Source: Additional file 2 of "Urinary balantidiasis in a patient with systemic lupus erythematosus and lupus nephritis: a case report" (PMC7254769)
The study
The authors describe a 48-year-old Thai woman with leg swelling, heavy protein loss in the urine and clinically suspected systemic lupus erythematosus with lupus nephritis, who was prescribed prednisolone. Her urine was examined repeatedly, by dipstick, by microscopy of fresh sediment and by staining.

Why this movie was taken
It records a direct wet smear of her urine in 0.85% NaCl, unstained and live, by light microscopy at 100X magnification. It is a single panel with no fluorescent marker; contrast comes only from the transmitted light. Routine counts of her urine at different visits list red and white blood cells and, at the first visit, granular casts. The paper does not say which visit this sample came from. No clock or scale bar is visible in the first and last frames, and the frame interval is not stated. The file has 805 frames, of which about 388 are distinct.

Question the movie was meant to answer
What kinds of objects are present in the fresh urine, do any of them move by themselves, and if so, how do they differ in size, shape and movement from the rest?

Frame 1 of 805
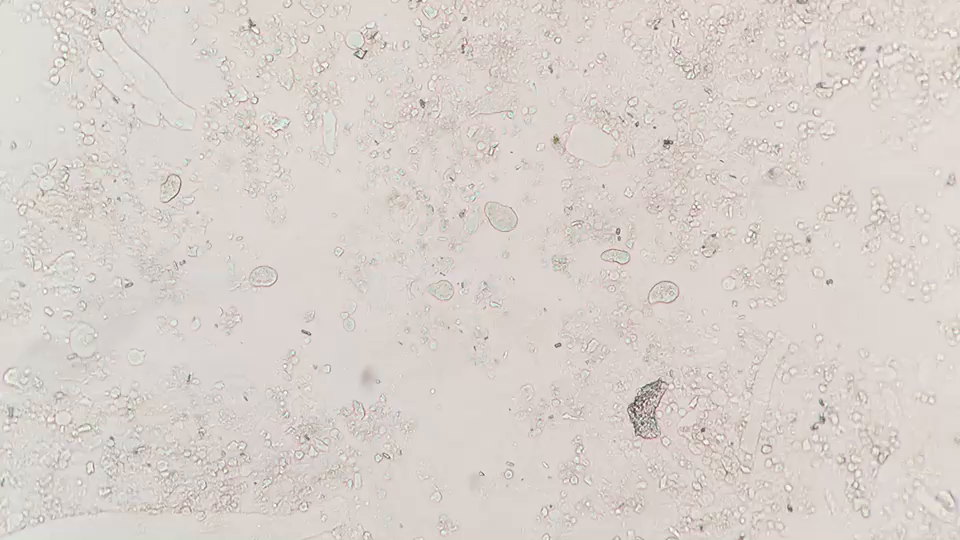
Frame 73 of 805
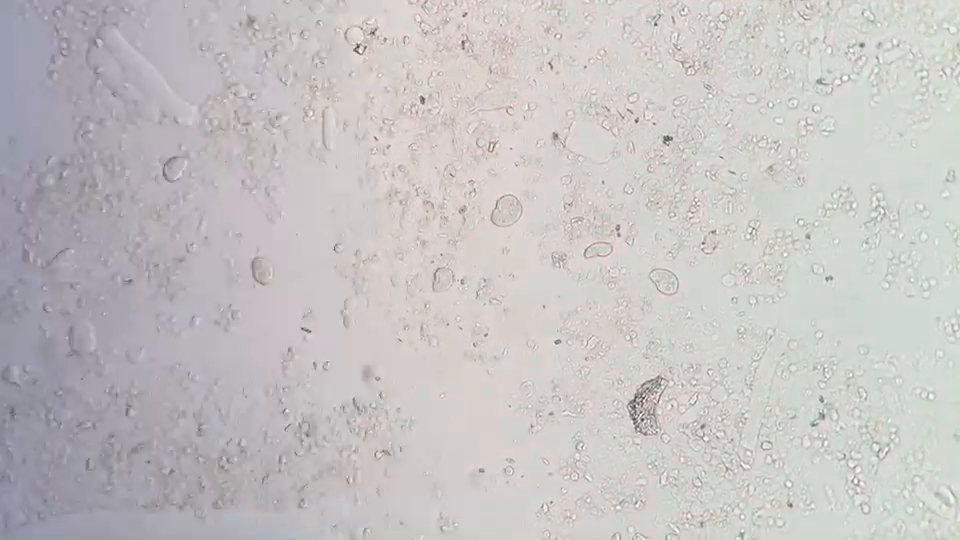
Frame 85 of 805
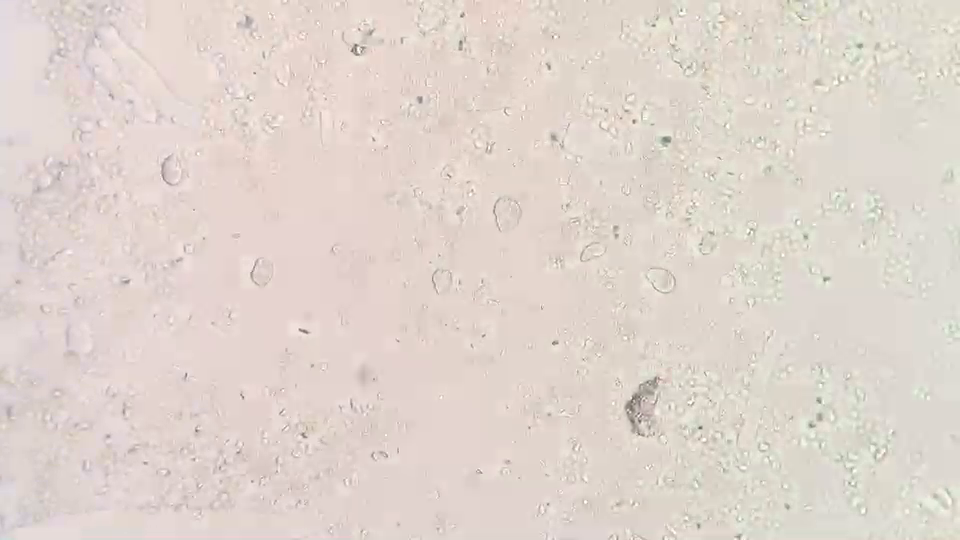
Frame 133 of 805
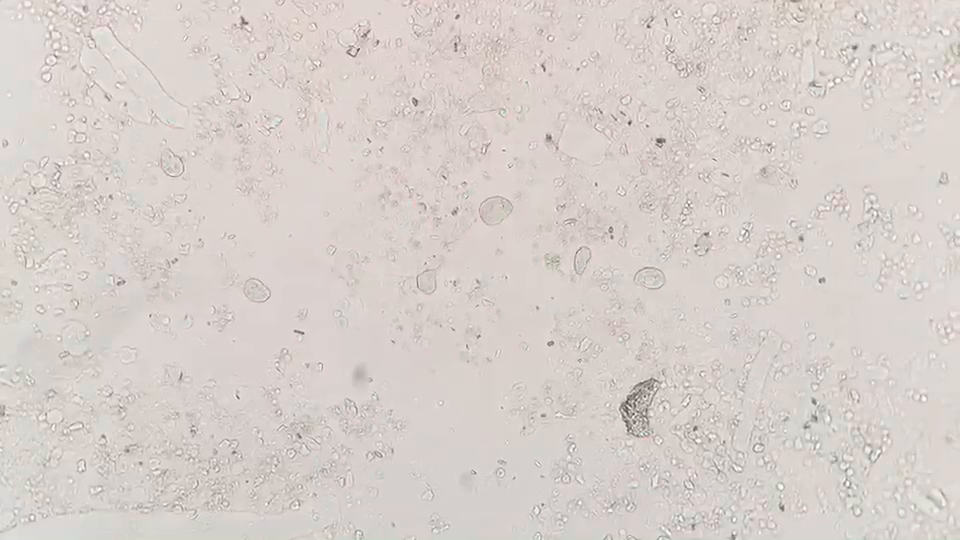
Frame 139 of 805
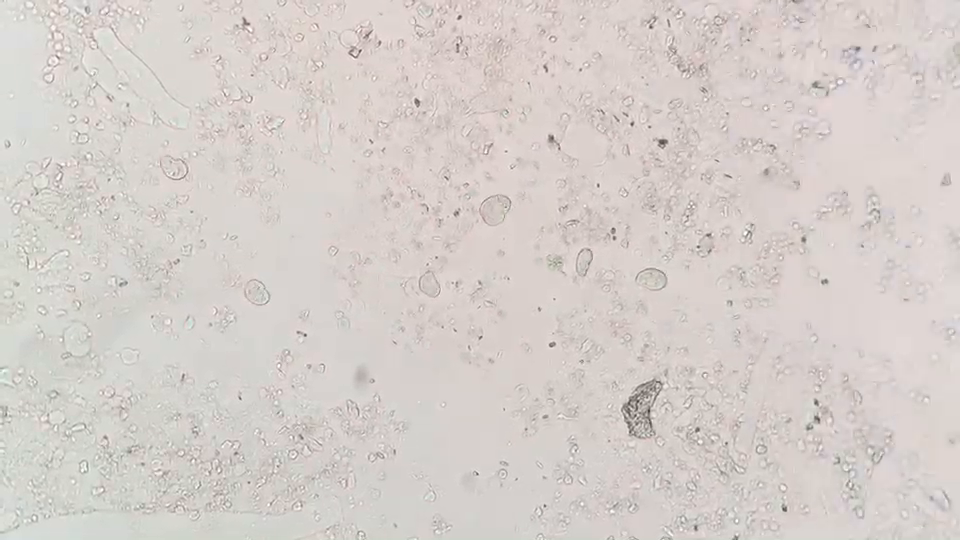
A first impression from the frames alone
The swimmers' shape and slow turning fit a Colpoda-like ciliate at least as well as Balantioides coli. Seen: firm, vesicle-filled, lopsided bodies alternate between smooth oval and side-notched kidney profiles (clear in the left-hand and slender cells at 207-363). They turn slowly on the spot with short glides and make no fast runs. Established: urinary B. coli has been described as large with rapid rotary motion, and urinary Colpoda as smaller and kidney-shaped (papers cited in the notes). Inference: a free-living ciliate from a container, water or skin is a live alternative to the published label, and would change the meaning from infection to contamination. No cilia, mouth or macronucleus is resolved, and size has no calibration.

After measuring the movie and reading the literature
Urine "Balantidium" may be a Colpoda-like ciliate
The one swimming cell seen closely in this patient's urine film, and two of the paper's photographs, show a notch on the side of the body, which fits a Colpoda-like ciliate better than the reported gut parasite Balantioides coli with its mouth at the front tip, although no DNA or silver stain was done to settle it.

A woman with suspected lupus nephritis was reported to carry Balantioides coli in her urine, identified by shape and movement. The first reader proposed that a Colpoda-like ciliate fits at least as well. The tests that would decide this, namely 18S sequence, silver stain and comparison with known cells, are absent from the paper and cannot be made from the files.

The observation holds. After drift removal, six cells in the 100x movie change place or orientation among still blood cells and casts. The two cleanly tracked cells turn 549 and 724 degrees in opposite senses, yet end 10 and 6 pixels from their starts. By eye, five of six show a notched side at times. I did not measure notch position in these six, and the two clean outlines are nearly convex (solidity 0.96-0.98).

The main evidence is one cell in the 400x movie. A side concavity was found in 106 of 178 sampled frames, about 38% of body length from one end, by eye the narrower one. It kept that offset while the cell turned about 285 degrees, and the narrow end stayed on the same side of it. The latter views were aligned on the notch, so only those two relations count as evidence. The authors' stained cell has a deep side notch which they label the mouth, and Fig. 1B is kidney-shaped.

B. coli is diagnosed with an apical vestibulum, and earlier urinary reports describe a mouth at the pointed front. A urinary Colpoda was described as kidney-shaped, about 40 um, with a cleft one third back. The authors print 30 x 37.5 um; my estimate for the 400x cell, with an assumed eyepiece field, is 51-62 um. Both overlap small B. coli.

Other results went against me or gave nothing. The posterior vacuole seen by eye was not isolated by a detector. No ciliary beat was resolved at the notch. Fig. 1C shows cilia crowding the narrow end. The cells recurred over visits and were absent after tetracycline. Slow turning separates nothing without reference cells.

I put a Colpoda-like ciliate at about 65%, B. coli at 20%. Genus, origin and contamination are untested; another colpodean would look similar. The nearest known paper, PMC8229052, already describes Colpoda in urine, so only the reassessment of this case is new. The paper shows the notch but considers no free-living ciliate.

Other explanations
1. Balantioides coli as published, about 20%. For: ciliated, narrow end with crowded cilia in Fig. 1C, size within the low range, recurrence over visits and absence after tetracycline. Against: side notch in 1 of 1 cell measured and in Fig. 1B and 1D, further back than an apical vestibulum. Negative stool is weak evidence, since another urinary B. coli report also had negative stool.
2. Another notched ciliate (other colpodean, Chilodonella-like), about 12%. For: oral structure and nucleus unresolved; Bryometopus, also a colpodean, has its mouth at one third to one half of body length and a posterior vacuole. Against: no positive feature selects it.
3. Notch made by tilt, crushing or neighbours, about 3%. For: detected in only 106 of 178 frames. Against: steady offset through about 285 deg and presence in the stained smear.
4. Human cells or debris moved by flow: rejected. The two clean tracks turn in opposite senses while the registered background stays still.

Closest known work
Nearest: PMC8229052 (opened, passages): Colpoda-like ciliate, probably C. steinii, in a 70-year-old woman's urine, by morphology without PCR. Same: urine, kidney shape, side cleft, size class. Differs: flagellate also present. What is left as new is only the reassessment of this Thai case from its own movies and figure.
PMC5343126 (opened, passages): urinary B. coli, about 61 x 51 um, mouth at pointed front, rapid rotary movement, negative stool. Same: label, size class, negative stool. Differs: mouth position and speed.
PMC10350665 (opened, passages): urinary B. coli about 200 x 50 um, mouth at tapered front; lists this case as balantidiasis and names only Paramecium as look-alike.
PMC3610628 (opened, passages): diagnosis with apical vestibulum, 30-300 um; the yardstick used.
PMC13209594 (opened, passages): reniform Colpoda with mouth near the equator and near-posterior vacuole, but 200-260 um; also describes Bryometopus.

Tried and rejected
First contour tracking lost the small and right cells; reseeded, still faulty in places for 4 of 6. Variance map for beating cilia at the notch: dominated by outline jitter and compression, no result. Vacuole ring detector: picked the notch region and blurred frames, so it does not support a posterior vacuole. The offset calculation gave distance from mid-body without sign; 'narrower end' was not computed. The 100x movie was not calibrated. Slow motion dropped as an argument because no known B. coli or Colpoda was measured for comparison.

